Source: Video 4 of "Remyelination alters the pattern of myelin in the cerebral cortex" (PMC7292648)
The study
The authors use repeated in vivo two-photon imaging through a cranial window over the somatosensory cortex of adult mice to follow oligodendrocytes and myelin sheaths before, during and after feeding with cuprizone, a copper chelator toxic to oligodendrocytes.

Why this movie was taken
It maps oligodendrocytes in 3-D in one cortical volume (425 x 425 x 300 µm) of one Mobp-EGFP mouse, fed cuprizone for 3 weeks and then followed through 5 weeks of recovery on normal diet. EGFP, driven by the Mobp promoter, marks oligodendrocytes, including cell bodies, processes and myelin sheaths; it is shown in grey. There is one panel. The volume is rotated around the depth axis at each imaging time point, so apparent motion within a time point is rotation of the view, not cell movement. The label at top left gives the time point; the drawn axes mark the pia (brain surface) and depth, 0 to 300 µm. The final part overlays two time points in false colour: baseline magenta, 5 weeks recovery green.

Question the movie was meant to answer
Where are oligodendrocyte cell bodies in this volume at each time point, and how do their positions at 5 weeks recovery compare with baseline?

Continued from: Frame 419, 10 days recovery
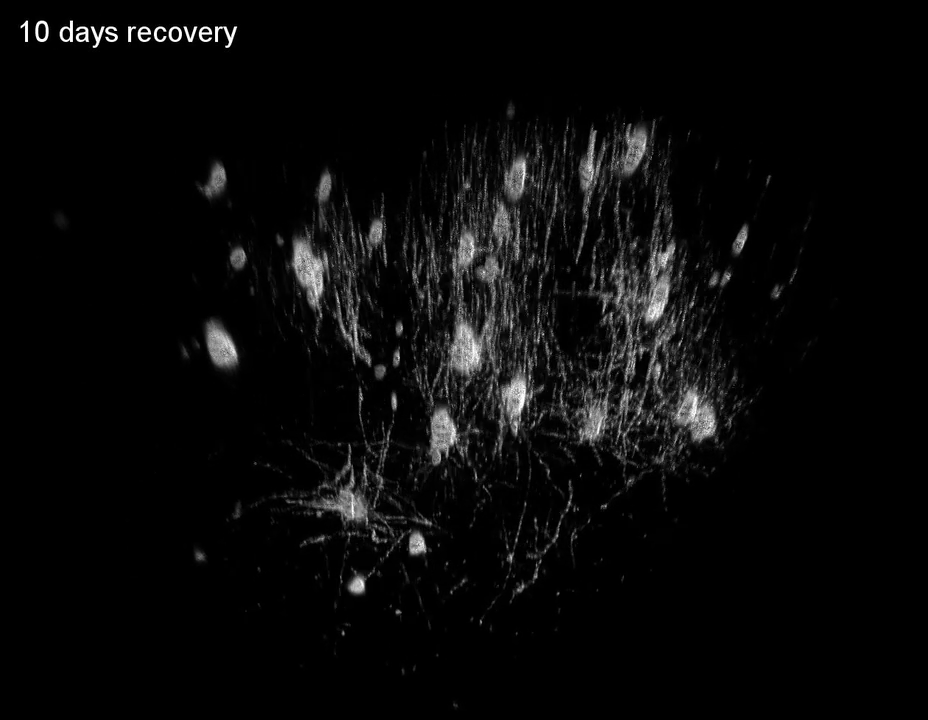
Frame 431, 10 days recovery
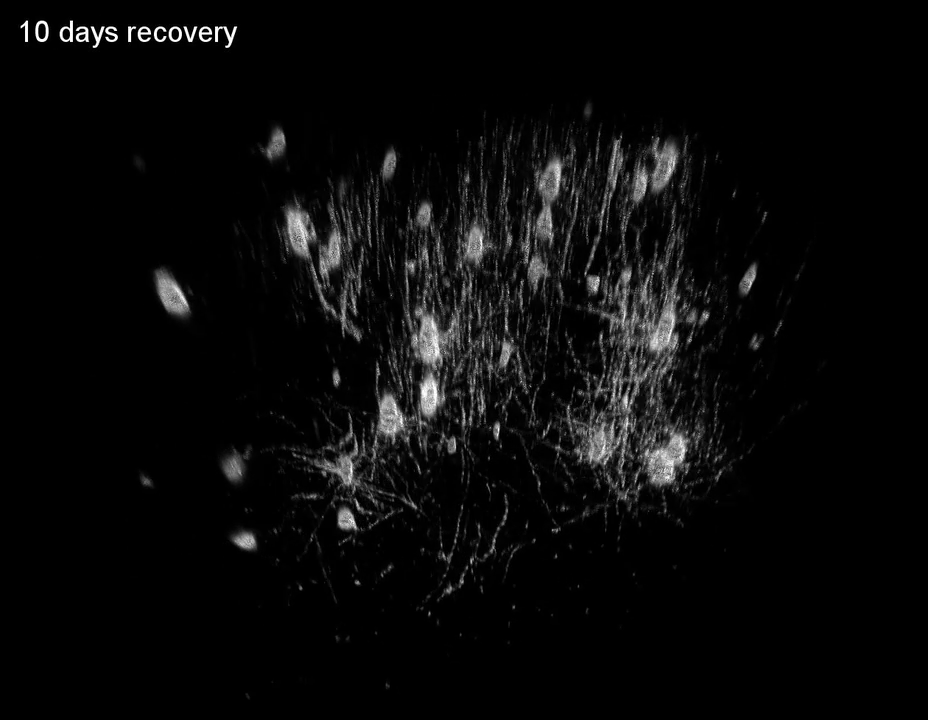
The oligodendrocyte population does not visibly change here: this is still the tenth day of recovery, and somata part or align only as the view turns. The new side helps assign arbors to cells. A smooth soma swings across just beneath the branched sparse-region cell as the view turns, while the processes stay centred on the smaller, irregular body. The arbor therefore belongs to that body and not to the smooth one, which strengthens its identity as a young oligodendrocyte reaching many axons.

Other overlaps also resolve. A bright body at the core's side becomes two somata, and a small cell appears from behind a large one in mid-core, so single views undercount cells. Young and surviving oligodendrocytes may sit close together, though size alone cannot tell them apart.

The dark pocket within the strand network persists, crossed by a fine strand, which supports patchy arbor or sheath coverage rather than a chance gap between overlapping strands. Axons there could be intact but unmyelinated, since they carry no label.

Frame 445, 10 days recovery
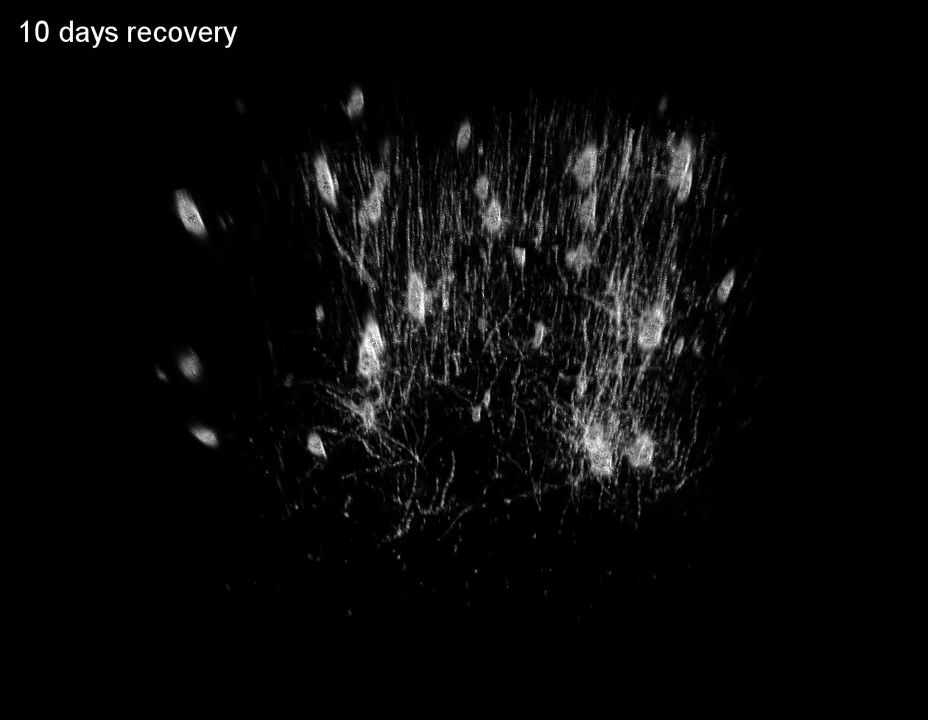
The oligodendrocyte population does not visibly change here: this is still the tenth day of recovery, and the cells keep a fixed arrangement as the view turns. Two large somata beside the branched sparse-region cell close into what looks like one long body, but this is alignment, not fusion or loss.

In the opposite lower part of the core, a tight pair of bright somata parts, and one slides across the strand-fringed cell. That bright patch therefore holds at least three cells, and its dense strands cannot all be credited to one arbor. Several OPCs probably differentiated near each other there, although a survivor could be among them.

A smooth soma at the upper edge of the core keeps a long oblique strand beneath it while its neighbour shifts away, so the strand probably belongs to that cell. A smooth-looking soma can thus still carry a process, making missing arbors weak evidence that a cell has lost its sheaths.

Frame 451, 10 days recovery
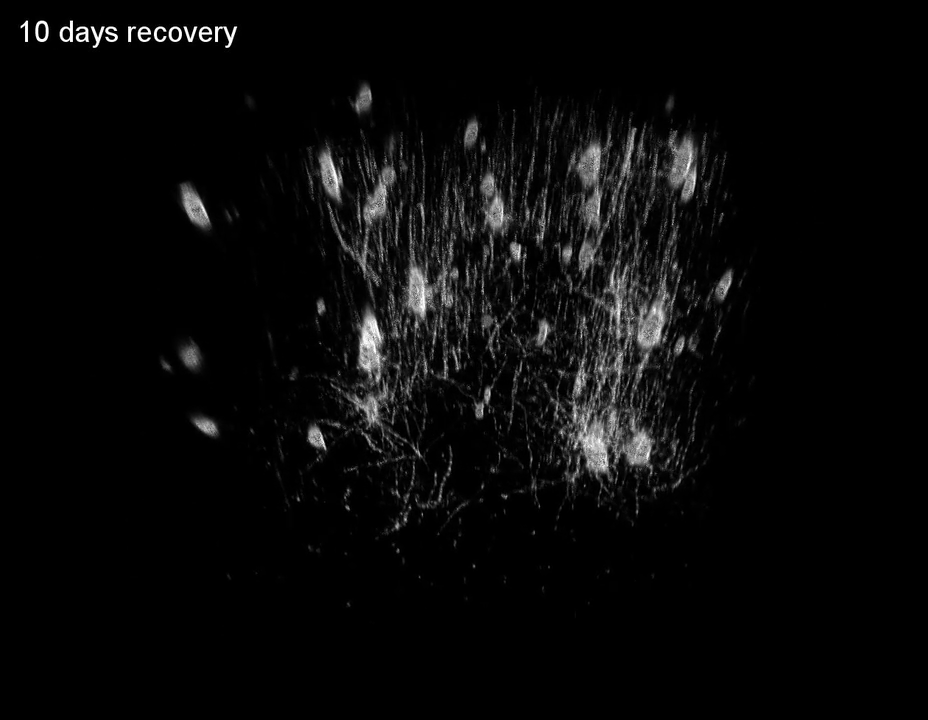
The oligodendrocyte population does not visibly change here: this is still the tenth day of recovery, and a slight further turn of the view only shifts the cells' alignment. One faint mid-core body resolves into a small soma beside a larger, dimmer one, so this is separation of overlapping cells, not division. Mature oligodendrocytes are not expected to divide; new ones come from OPCs.

The oblique strand below the smooth upper-edge soma meets a second strand running down from the neighbouring soma, and the two still meet in a Y after this small turn. I assigned that strand to the smooth cell too confidently, since the lower stretch could belong to either. Two oligodendrocytes can myelinate adjoining stretches of one axon, but the strands may simply cross at different depths. The branched sparse-region cell keeps its radiating arbor, consistent with a young oligodendrocyte still contacting several axons.

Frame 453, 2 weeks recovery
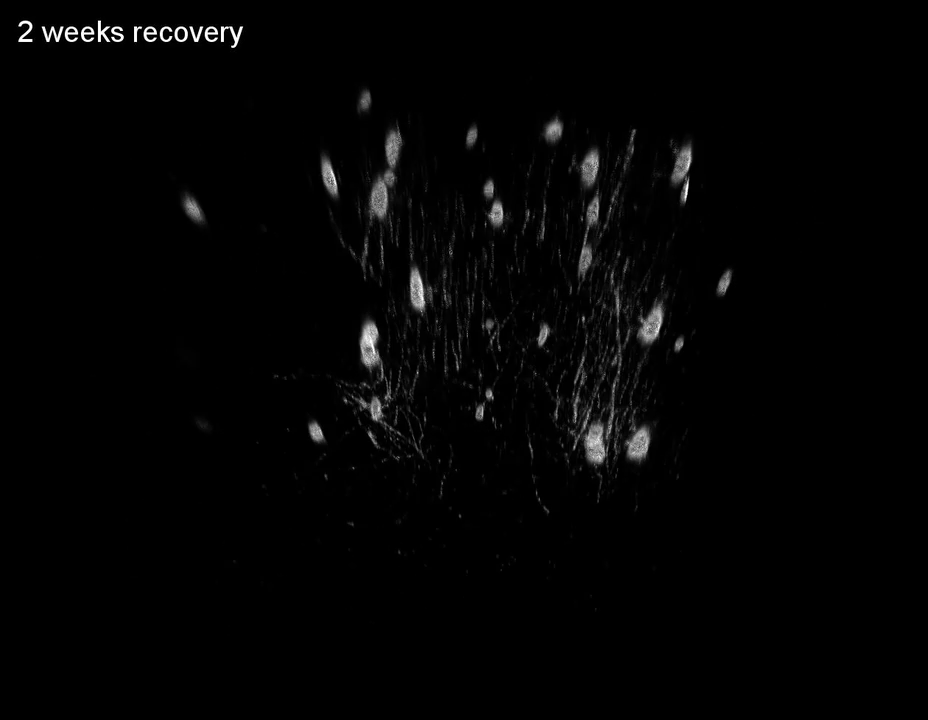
Oligodendrocyte replacement continues but more slowly: at a closely matching angle, about two clear new EGFP-positive somata appear in four days, both near the top of the core. These are probably OPCs that differentiated later than the main burst. Most large cells hold their positions, so many recent recruits seem to have survived.

Several small, faint somata in the upper core disappear while similar neighbours persist, suggesting late deaths, though dimmer imaging could hide some. The outer-edge cells fade as a group, so their disappearance is weaker evidence of death.

The halo of fine strands around the strand-fringed cell has gone, leaving compact somata that partly overlap at this angle, with long strands still running nearby. Young oligodendrocytes are known to prune exploratory processes as sheaths stabilise, which fits. However, strands thin across the whole volume, pointing also to lower signal or changed display; the dense strands at ten days therefore overstated my case for new sheaths. The branched sparse-region cell keeps a reduced arbor.

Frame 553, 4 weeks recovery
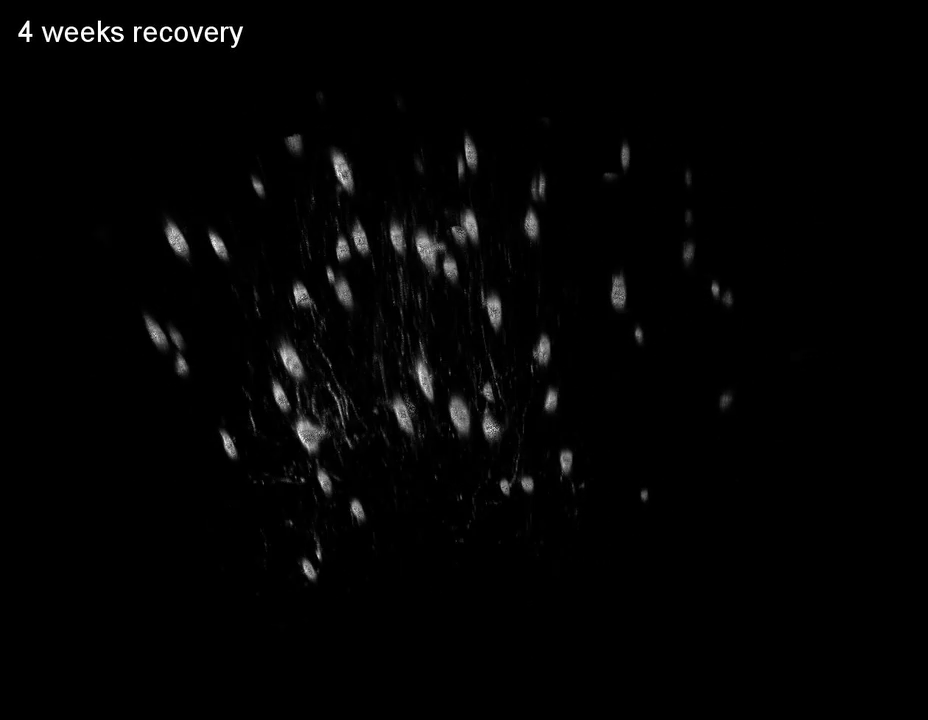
Oligodendrocyte replacement surges again between two and three weeks of recovery, then gains fewer cells by four weeks. At matching angles, EGFP-positive somata rise from about thirty to about forty-five across the first step, and roughly seven more clear ones appear by four weeks. Many additions are large and bright, with nothing in their place at two weeks, so better signal alone is unlikely to explain them. They are probably OPCs that differentiated late, so my earlier view that replacement was tapering came too soon.

The gain includes small, faint cells along the outer edge. Some may be cells that had only dimmed at two weeks, which weakens any claim that those had died. By four weeks the core and edge groups largely persist. A fairly large soma now sits beside a small, established one at the outer edge, probably another recruit.

Strands are clear at three weeks but thin widely by four, while somata stay numerous. That fits dimmer imaging, perhaps with some pruning, better than renewed demyelination, which should also cost cells. Local clusters remain separated by gaps, so whether the baseline positions are restored stays open.

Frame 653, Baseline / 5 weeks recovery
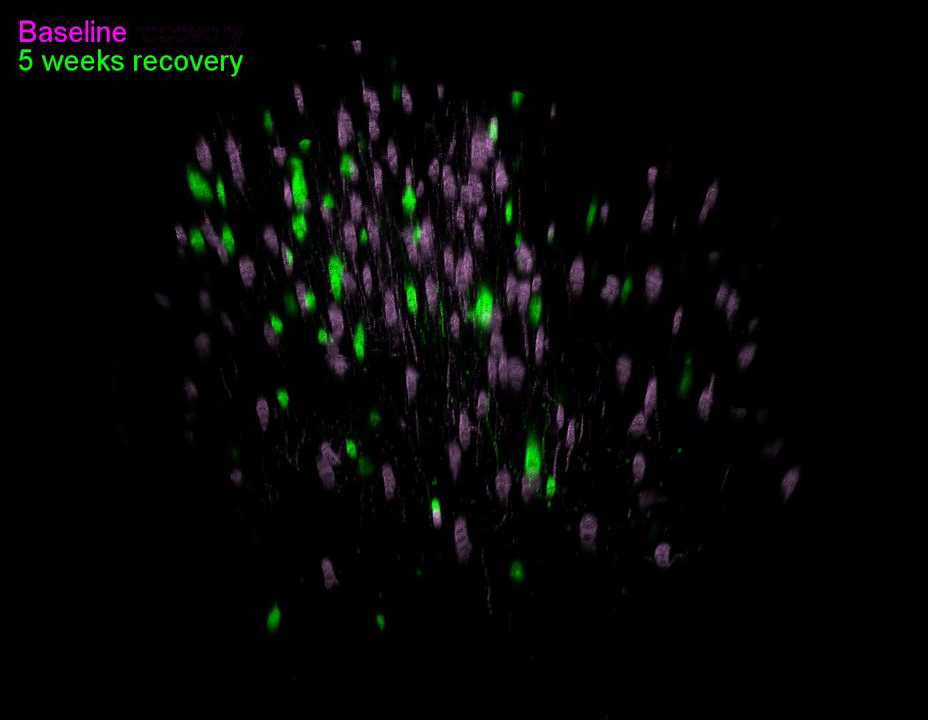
The oligodendrocyte population has been only partly rebuilt by five weeks of recovery, and mostly at new positions. Replacement has not stopped: between four and five weeks about five large, bright somata appear where none was visible, including one deep and one in the core that are now among the largest cells. Many established cells dim, so the visible total stays in the mid-forties. The overlay contrasts these with baseline cells more than twice as numerous: most recovery somata lie beside or between baseline ones, while many baseline positions, especially in the crowded upper core, have no counterpart.

This fits replacement by OPCs. In other work these keep their own spaced territories, so they probably differentiate near where they already sit rather than moving into a dead cell's place. A new soma could still reach a formerly myelinated axon, but soma maps cannot show whether old sheaths were restored.

A few somata overlap between dates and may be original survivors, although cells at different distances can coincide in this view. Such limited overlap suggests I credited too many small cells as survivors; in related in vivo work nearly all oligodendrocytes present at five weeks of recovery were newly formed (PMC12784134).

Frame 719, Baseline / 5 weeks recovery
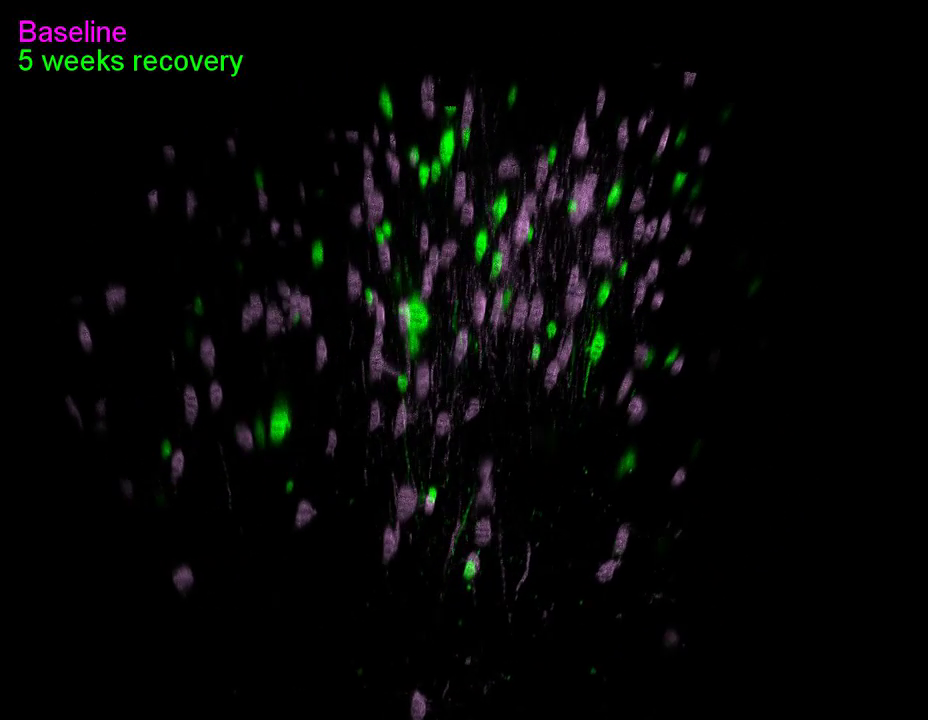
The oligodendrocyte population does not visibly change here: the overlay compares two fixed dates, and somata shift only because the view turns. The turn does test which overlaps are real. The large recovery cell in the core looks double-labelled, then clean, then double-labelled again as baseline somata pass across it, so that overlap is chance alignment. By contrast, one small deep soma keeps a baseline soma against its tip throughout, the two centres lying roughly 10 µm apart and mainly along depth. It may be a survivor slightly displaced between sessions, or a new cell differentiating right beside an old site.

Such lasting pairs are rare, which strengthens the case for replacement at mostly new positions. Recovery cells stay interspersed among baseline ones, while a compact baseline group at one side has almost no counterpart, so rebuilding is locally uneven. A long strand from the recovery date runs near a recovery soma in the core and shifts slightly against it as the view turns. It is probably a process or sheath, but neither its parent cell nor whether it covers a previously myelinated axon can be read from this map.

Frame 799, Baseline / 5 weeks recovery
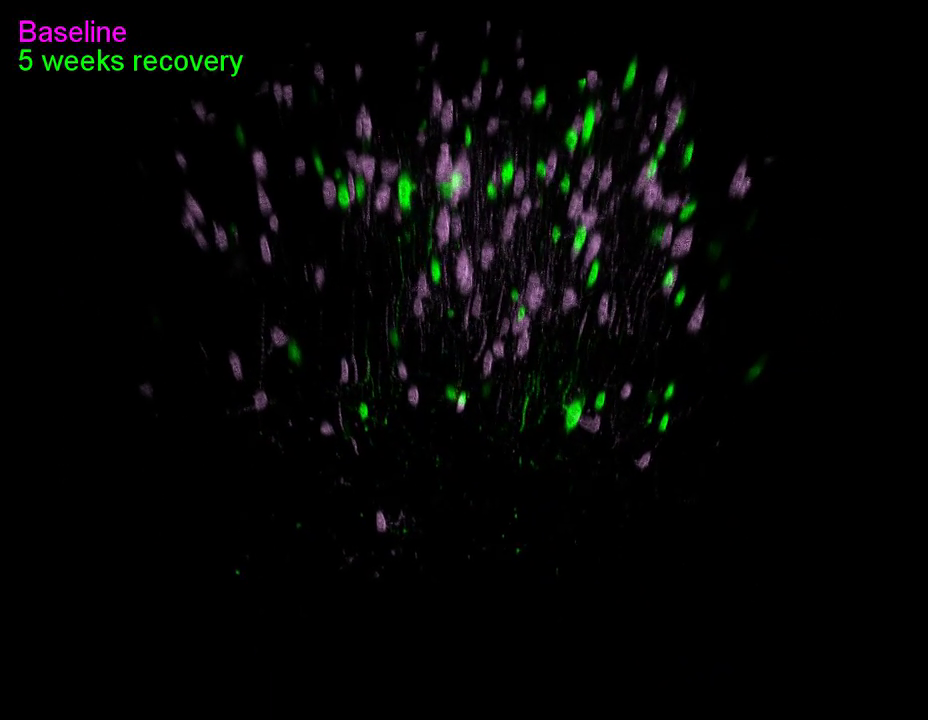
The oligodendrocyte population does not visibly change here: the same two dates are being compared, and somata drift only because the view turns. A wider range of angles supports incomplete replacement, mostly at new positions. The large core recovery cell is crossed by baseline somata again but ends clear of them, and another recovery soma near the sparse end, apparently double-labelled at first, separates from its baseline neighbour. One small deep soma stays joined to a baseline soma through the turn, making it the strongest candidate survivor. What appears to be the same cell can be followed back through every recovery session to the end of cuprizone feeding, small and compact throughout, which argues against a late-born OPC daughter; only its link to the baseline soma rests on position alone.

The compact baseline group still lacks recovery somata as it turns, so local losses remain unfilled. Patchy rebuilding probably reflects where surviving OPCs sat and differentiated.

The long core strand moves clear sideways of the recovery soma above it. It may therefore belong to another oligodendrocyte, so soma positions alone cannot show whose axons were remyelinated.

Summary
Oligodendrocytes wrap cortical axons in myelin. Because Mobp-EGFP switches on late in the lineage, it reports mature cells but not their precursors (OPCs). At baseline, roughly 100 to 120 EGFP-positive somata can be told apart, most densely toward the pia and sparsely at the deep end. Most persist through 1 week of cuprizone. Losses become likely at 2 weeks and convincing by 3 weeks, although many cells remain. The steepest fall follows withdrawal, to about 50 to 65 at 3 days and 25 to 40 at 5 days of recovery, as expected if earlier metabolic injury kills cells late.

The first large, bright replacements appear by day 3, while loss continues. They increase at 1 week and especially by 10 days, when some carry radiating arbors. These are probably OPCs that differentiated, though the OPCs are unseen. Few clear additions come at 2 weeks; about fifteen follow by 3 weeks, about seven by 4 weeks and about five by 5 weeks. The visible total ends in the mid-forties, less than half of baseline. Strand brightness varied between sessions, so somata are the safer evidence.

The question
The movie answers this partly. Somata are spread throughout the volume at baseline, thinned but largely at their old positions at 3 weeks of cuprizone, sparse at 5 days of recovery, and repopulated unevenly from 10 days onward. The turning overlay shows that most 5-week somata lie beside or between baseline ones, while many baseline positions stay empty. Several apparent matches separate as the view turns, so they were chance alignments. One small deep pair stays together, about 10 µm apart; what appears to be the same cell can be followed back to 3 weeks of cuprizone, so it is probably a survivor. The main conclusion, mostly new positions, is fairly clear and agrees with related in vivo work, where nearly all 5-week cells were newly formed (PMC12784134). Exact counts, most individual fates and small registration errors cannot be settled from rotating projections, nor can the restoration of particular sheaths.

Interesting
1. Replacement is locally uneven: a compact baseline group at one side has almost no counterpart at 5 weeks. Local OPC supply or inhibitory signals could limit differentiation there, or replacement may simply be random. Related work found replacement least complete in deep zones (PMC12784134), but the deep cells here are too few to test that. The gap is fairly sure, its cause unknown. Imaging OPCs with a second reporter and testing cell spacing against random models would help.

2. Young cells look unusually large and bright, then become smaller, dimmer and less branched. Dimmer imaging contributes here, but in a companion recording of recovery, cells that appeared by day 3 or 5 shrank and faded over the next weeks while an older soma kept its size and later recruits arrived bright. New cells in an unfed control do the same. A normal growth phase followed by pruning is therefore fairly likely. Daily imaging with a reference fluorophore, plus MBP and Caspr staining, could measure the pruning.

3. Replacement seems to come in two waves, by 10 days and by 3 weeks, then continues slowly to 5 weeks. OPCs ready to differentiate might respond first, with newly divided ones following. The bright 3-week recruits were not merely hidden at 2 weeks, but this is one block in one mouse, and related work describes a single peak rate near 2 weeks (PMC12784134), so confidence is low. EdU pulses with OPC fate mapping in several mice would test it.

